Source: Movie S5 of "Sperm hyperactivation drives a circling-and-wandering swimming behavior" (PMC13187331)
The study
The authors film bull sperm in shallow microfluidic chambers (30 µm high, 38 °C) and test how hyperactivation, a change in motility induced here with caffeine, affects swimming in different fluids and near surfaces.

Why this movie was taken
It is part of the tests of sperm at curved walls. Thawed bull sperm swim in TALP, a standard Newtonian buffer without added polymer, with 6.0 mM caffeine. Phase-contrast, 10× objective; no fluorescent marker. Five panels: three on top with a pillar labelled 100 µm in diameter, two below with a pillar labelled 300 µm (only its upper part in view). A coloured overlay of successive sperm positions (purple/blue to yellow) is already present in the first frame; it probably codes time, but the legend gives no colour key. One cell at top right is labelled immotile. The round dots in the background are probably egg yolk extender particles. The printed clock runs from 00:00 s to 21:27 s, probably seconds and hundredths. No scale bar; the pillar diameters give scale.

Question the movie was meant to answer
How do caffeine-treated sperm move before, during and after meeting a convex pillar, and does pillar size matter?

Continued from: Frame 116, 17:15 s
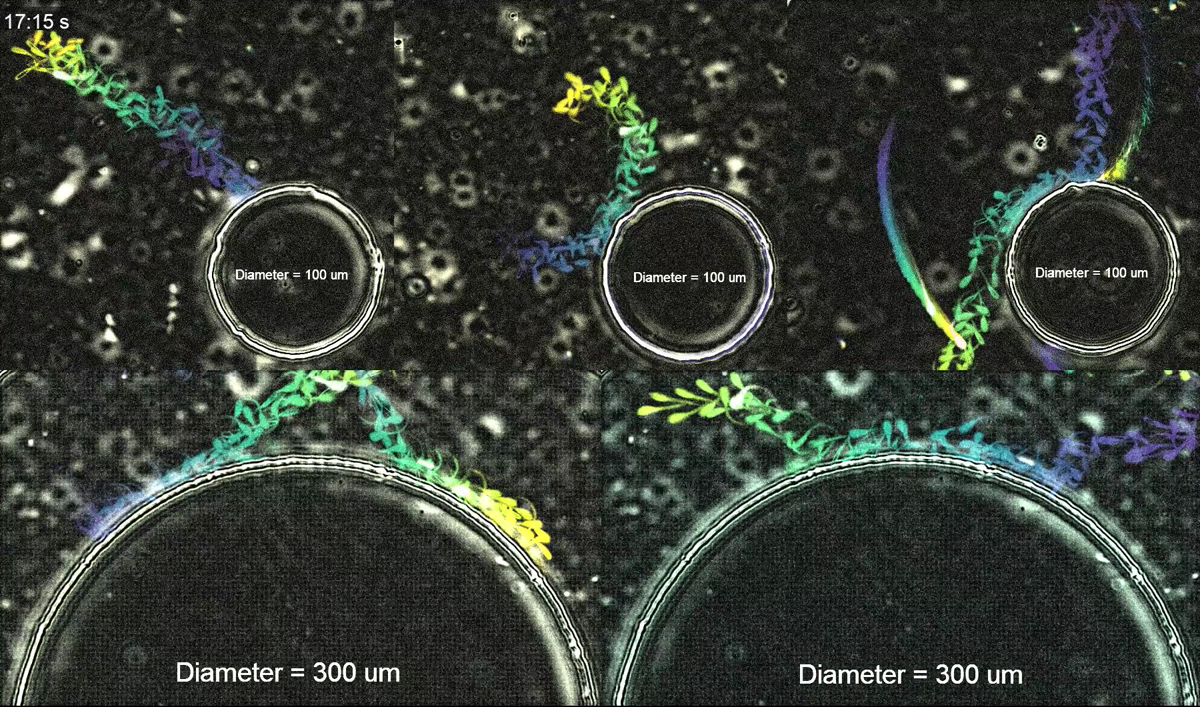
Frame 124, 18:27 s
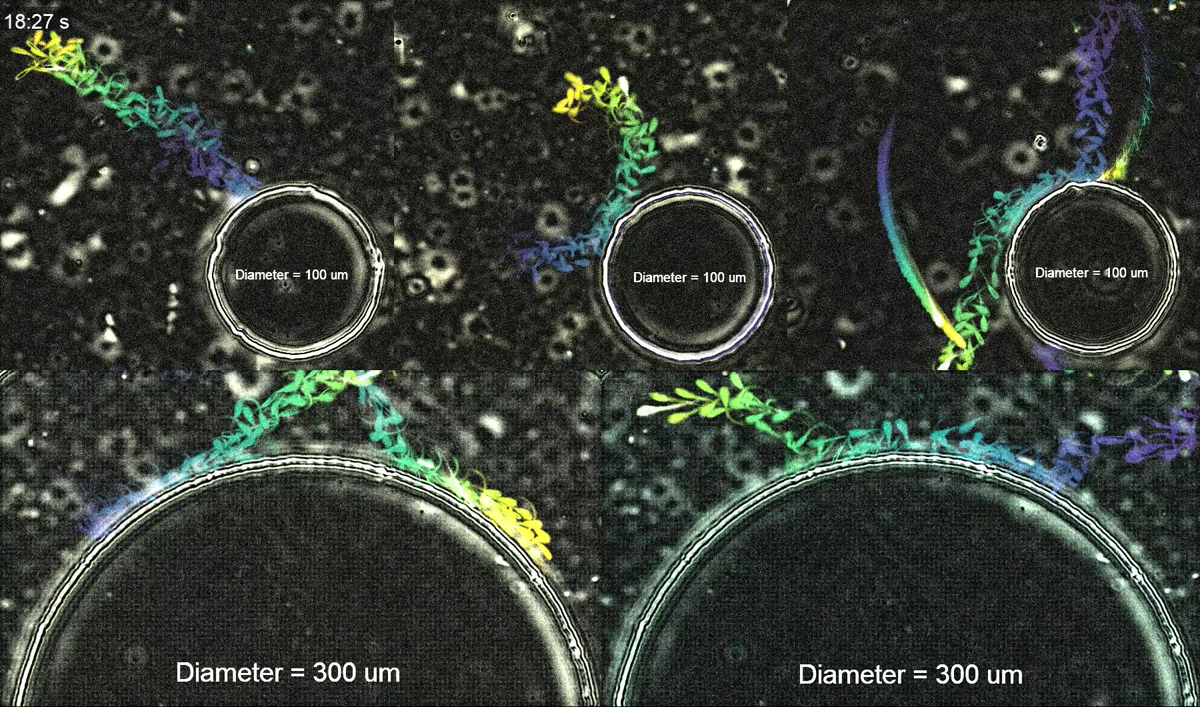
Away from the wall, the detached sperm do not all swim alike, and none returns to a pillar. The cell that left the right-hand large pillar gains another 40 µm or so on a nearly straight course. Its head alternates between the two sides of the path while still pointing outward, so opposing strokes now nearly cancel their rotations and leave mostly thrust. Its flagellar bends may have become more symmetric, but the frames probably undersample the beat, so loss of hyperactivation cannot be inferred.

The cell from the middle small pillar, by contrast, turns its head sideways as its tail hooks, then straightens and gains only about 25 µm. The left and right small-pillar cells make little net progress, the latter near the edge of view.

The second sperm at the left large pillar still holds the surface, advancing little. At the right-hand small pillar, another, faint sperm has come within about 15 µm of the wall. It has moved smoothly at close to the immotile cell's pace, with a flickering head but no wide turns, so drift rather than swimming probably brings it in and it says little about wall attraction. The comparison of pillar sizes is unchanged, but strong, erratic reorientation clearly continues without wall contact.

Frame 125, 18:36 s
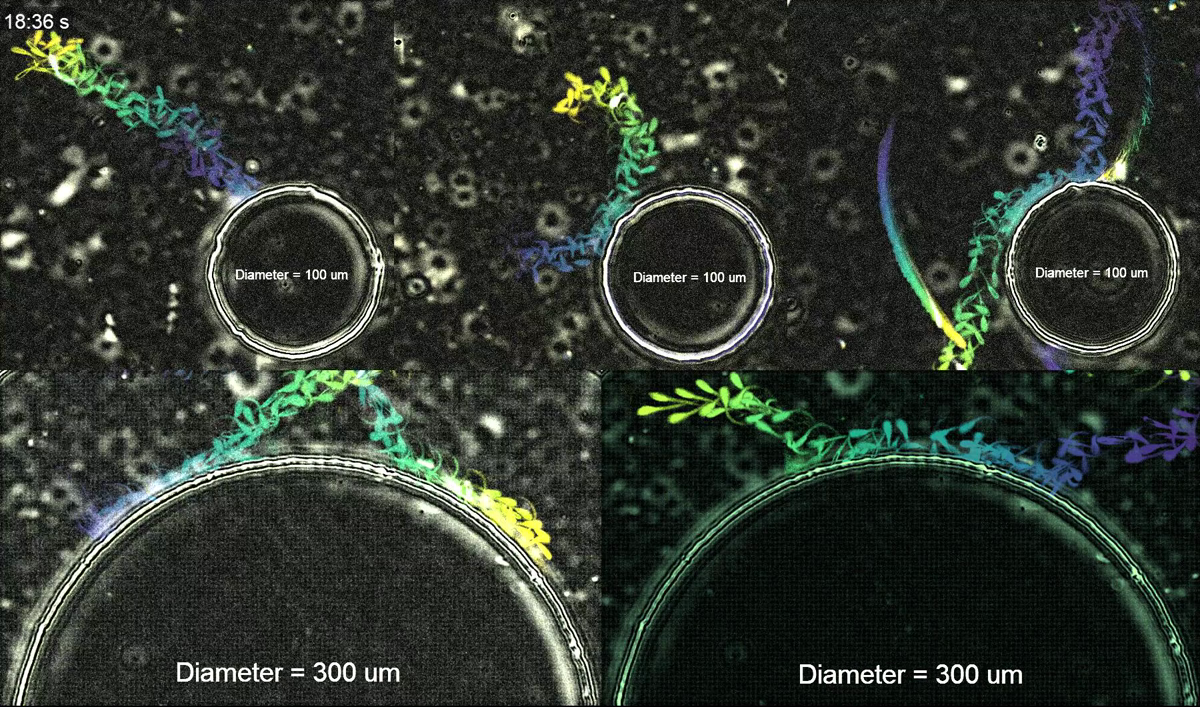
The sperm do little that is new over this very short interval. The cell that left the right-hand large pillar is no longer visible as a live cell at the outer end of its track, but its whole panel darkens and only the overlay stays bright. Its clip has probably ended, so this is neither a change in the cell nor evidence of where it went next. Its record therefore closes with the sperm detached and heading outward, and whether it later met the wall again is unknown.

The cell beyond the middle small pillar shifts by at most about 10 µm, probably a head swing from another one-sided stroke rather than travel. The left and right small-pillar cells stay in open fluid, and the second sperm at the left large pillar still holds the wall. With no new contact or escape, the comparison of pillar sizes is unchanged.

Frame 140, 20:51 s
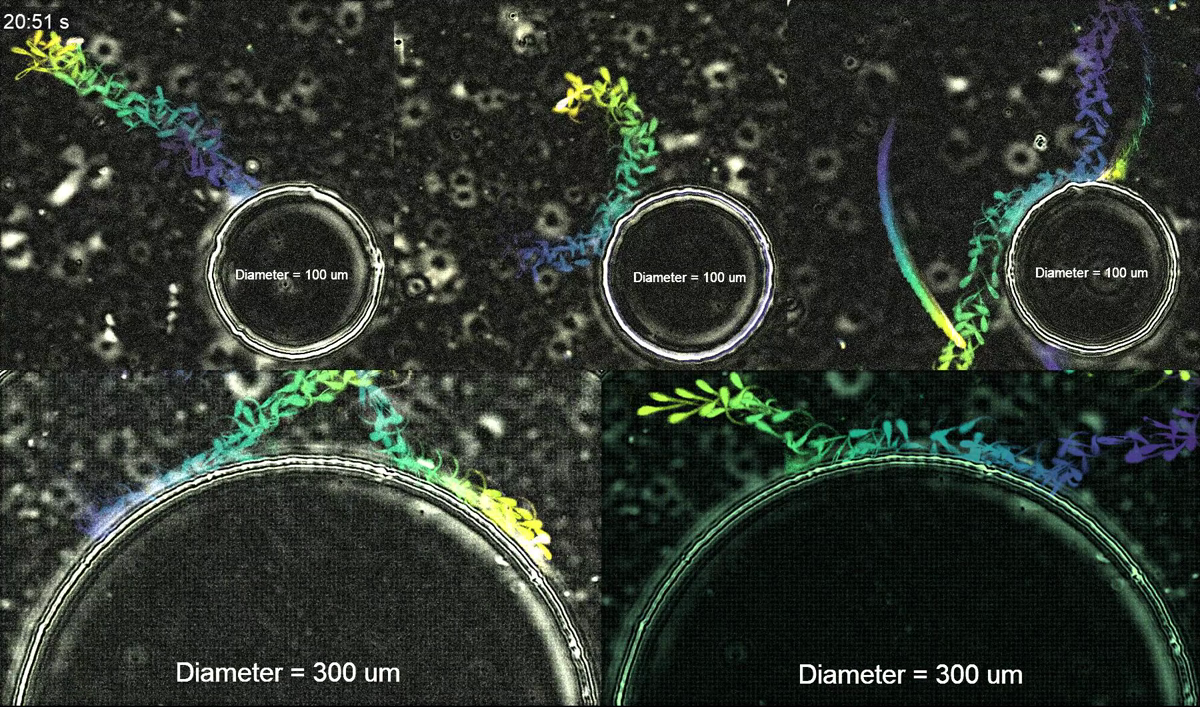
The second sperm at the left large pillar has gone from creeping to travelling, covering roughly 45 µm along the wall and staying within about 10 µm of it. Its head repeatedly swings away from the surface and back toward the tangent, and at one point the tail folds into a deep hook. Each outward turn was probably cancelled by a later stroke before the cell was clear, the opposite of the first sperm's detachment here. A large, gently curved pillar may give more time for such correction, but both outcomes on one pillar suggest that stroke sequence also matters.

In open fluid, the sperm beyond the middle small pillar moves about 25-30 µm as its course bends sideways, while the one beyond the left small pillar shifts its head with no clear outward gain. Neither returns to its wall. The right-hand small-pillar cell is too close to the edge of view to follow.

The faint sperm at the right-hand small pillar now settles against the wall, apparently carried there by drift. So far the count stands at five swimmers detached and one still at a wall, besides this probably passive arrival.

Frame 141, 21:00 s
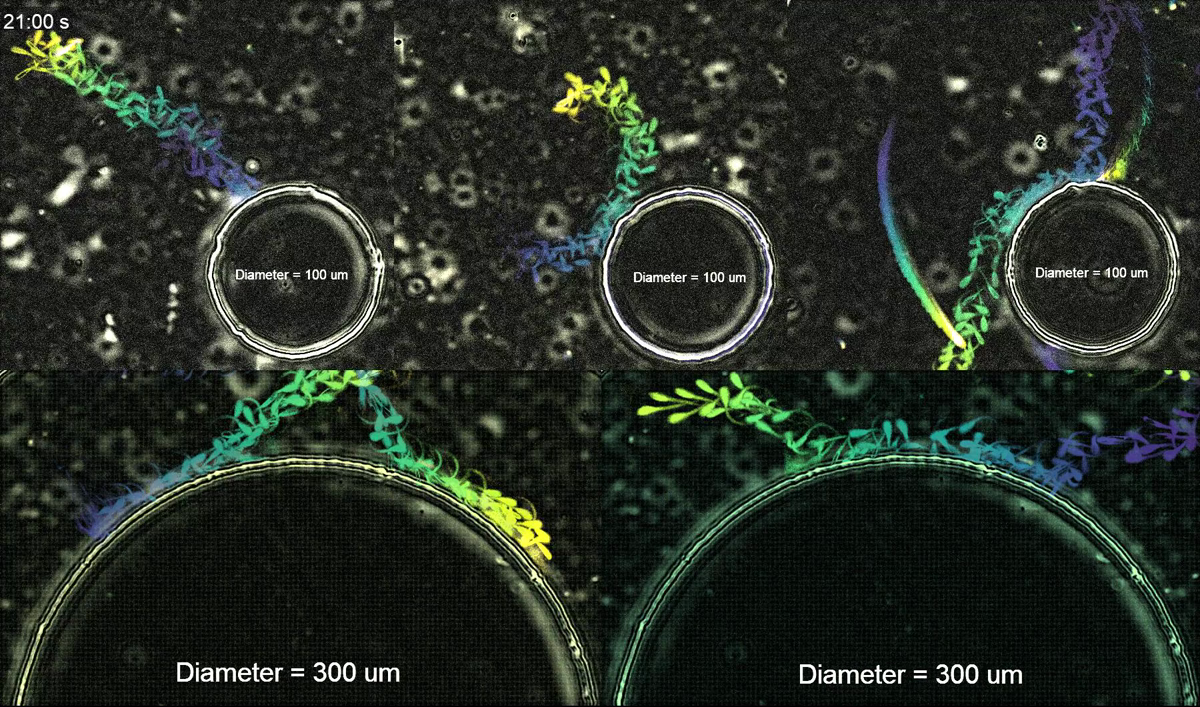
The sperm show no new contact or escape over this very short interval. The second sperm at the left large pillar can no longer be made out as a live cell at the end of its track, but its whole panel has dimmed as the other large-pillar panel did earlier. Its clip has probably ended, so this is neither a detachment nor a change in beating. Its last clear position is beside the wall, so its holding time, nearly 7 minutes on the printed clock, is only a minimum and a later escape remains possible.

The cells beyond the left and middle small pillars remain in open fluid, with no clear net travel or return. The immotile cell has scarcely moved.

The record thus stands at five observed detachments, three from small and two from large pillars, plus one large-pillar encounter cut off before its outcome. That minimum is no longer than the roughly 9 minutes for which the right-hand small-pillar cell stayed at or near its wall, so it does not by itself point to longer holding on the gentler curve.

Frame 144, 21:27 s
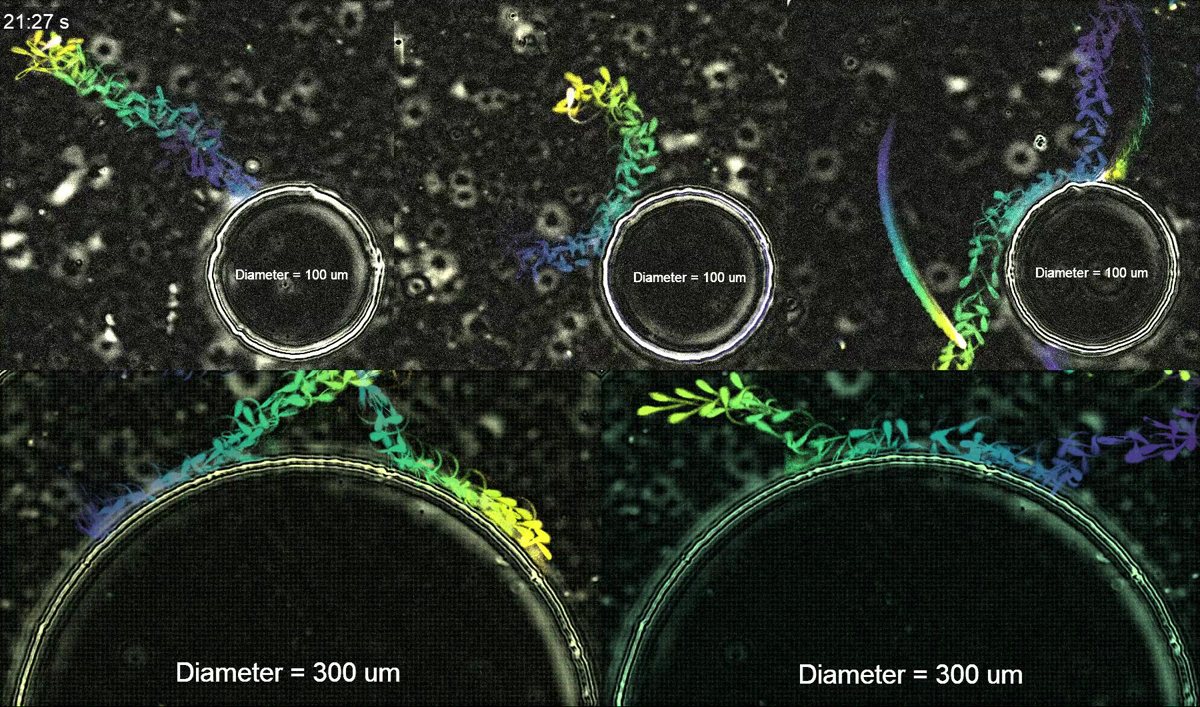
The sperm end the record still turning more than they travel. Beyond the middle small pillar, the cell's head swings to a sideways heading and then back to a steep one, with its tail curled beside it, yet it makes no clear net progress. The cell beyond the left small pillar likewise swings its head through a wide angle around nearly the same place. Deep strokes are probably still rotating both, well after contact. The immotile cell barely moves, and the ended large-pillar clips add nothing.

Across the movie, these caffeine-treated cells reorient erratically before, during and after contact. The wall holds them or guides them for a while, but all five observed detachments carry cells away without a visible return. This fits flagellar turning overcoming wall attraction, on a convex surface that may make leaving easier. Both pillar sizes permit wall-following and escape; a size effect on holding time remains untested with so few cells, and without untreated controls caffeine's own contribution cannot be isolated here.

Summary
A bull sperm's dynein-driven flagellum supplies both thrust and torque. Caffeine, by raising cAMP and calcium in other work, favours deep, asymmetric bends, so heading depends on whether successive turns cancel. Until about 03:45 most cells turned more than they advanced, and the sperm at the left large pillar pivoted on one wall spot while its tail hooked to either side and straightened. By 06:27, three sperm were at or nearly at other walls. By 09:09 one had left the left small pillar, the middle cell had reached its pillar, and both large-pillar cells were moving along their walls. By 11:51 the right-hand small-pillar cell was also sliding around its wall. The first left large-pillar sperm and the middle small-pillar sperm had left by 14:33, and the two right-hand cells by 17:15. A second sperm followed the left large wall from about 14:00 until its clip dimmed after 20:51. A faint sperm, moving at the immotile cell's pace, came to rest late against the right-hand small pillar. No detached cell visibly returned.

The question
The movie answers it partly. How the cells move is clear: they reorient erratically before contact (02:42-03:45), pivot or slide at the wall (03:45-15:20), then usually leave (08:00-15:30) and mostly keep turning outside (18:27-21:27). Five of six swimmers' encounters ended in detachment, three at small and two at large pillars.

Size is unresolved. On the printed clock, the small-pillar cells stayed at or near the wall for about 02:30, 04:10 and 09:00; the right-hand large-pillar cell stayed for about 09:10, the first left large-pillar cell for at least 12:50 and the second for at least 06:50. The ranges overlap, the samples are tiny, one large-pillar sperm began at the wall and another's outcome was cut off. Nor is convexity required for escape: in the same buffer with caffeine, a sperm also leaves the inward-curving wall of a 600 µm-radius chamber (Movie S4). Without untreated cells at pillars, caffeine's role is not isolated.

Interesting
1. Sperm heads alternate between a broad bright face and a narrow outline, and one cell's tail hooks to opposite sides (02:42-03:18). Rolling may persist during asymmetric beating and reverse the turning direction: in bull sperm it lets an asymmetric beat average into progress (PMC8387022), and in mouse sperm occasional rolls abruptly change the path (PMC4354980). I am moderately sure of rolling and unsure of the link here. High-speed imaging at higher magnification, scoring head face against turn direction, would test it.

2. The sperm leaving the right-hand large pillar swims nearly straight (18:27), unlike the other escapees. Its beat may have become more symmetric, or opposing strokes may simply have cancelled. My confidence is low, as one cell is probably undersampled. Tracing flagellar curvature, ideally with a calcium indicator, would separate these.

3. The immotile cell drifts roughly 125-130 µm over the movie, and the faint sperm in the same panel moves at nearly the same rate until it meets the pillar, so flow alone can deliver a cell to a wall. Flow may therefore have aided the right-hand small-pillar sperm's approach, slide and departure. I am confident of the drift but unsure of its effect; the other panels have no clear passive tracer. Tracer beads in sealed, flow-free chambers would show how much is self-propelled.

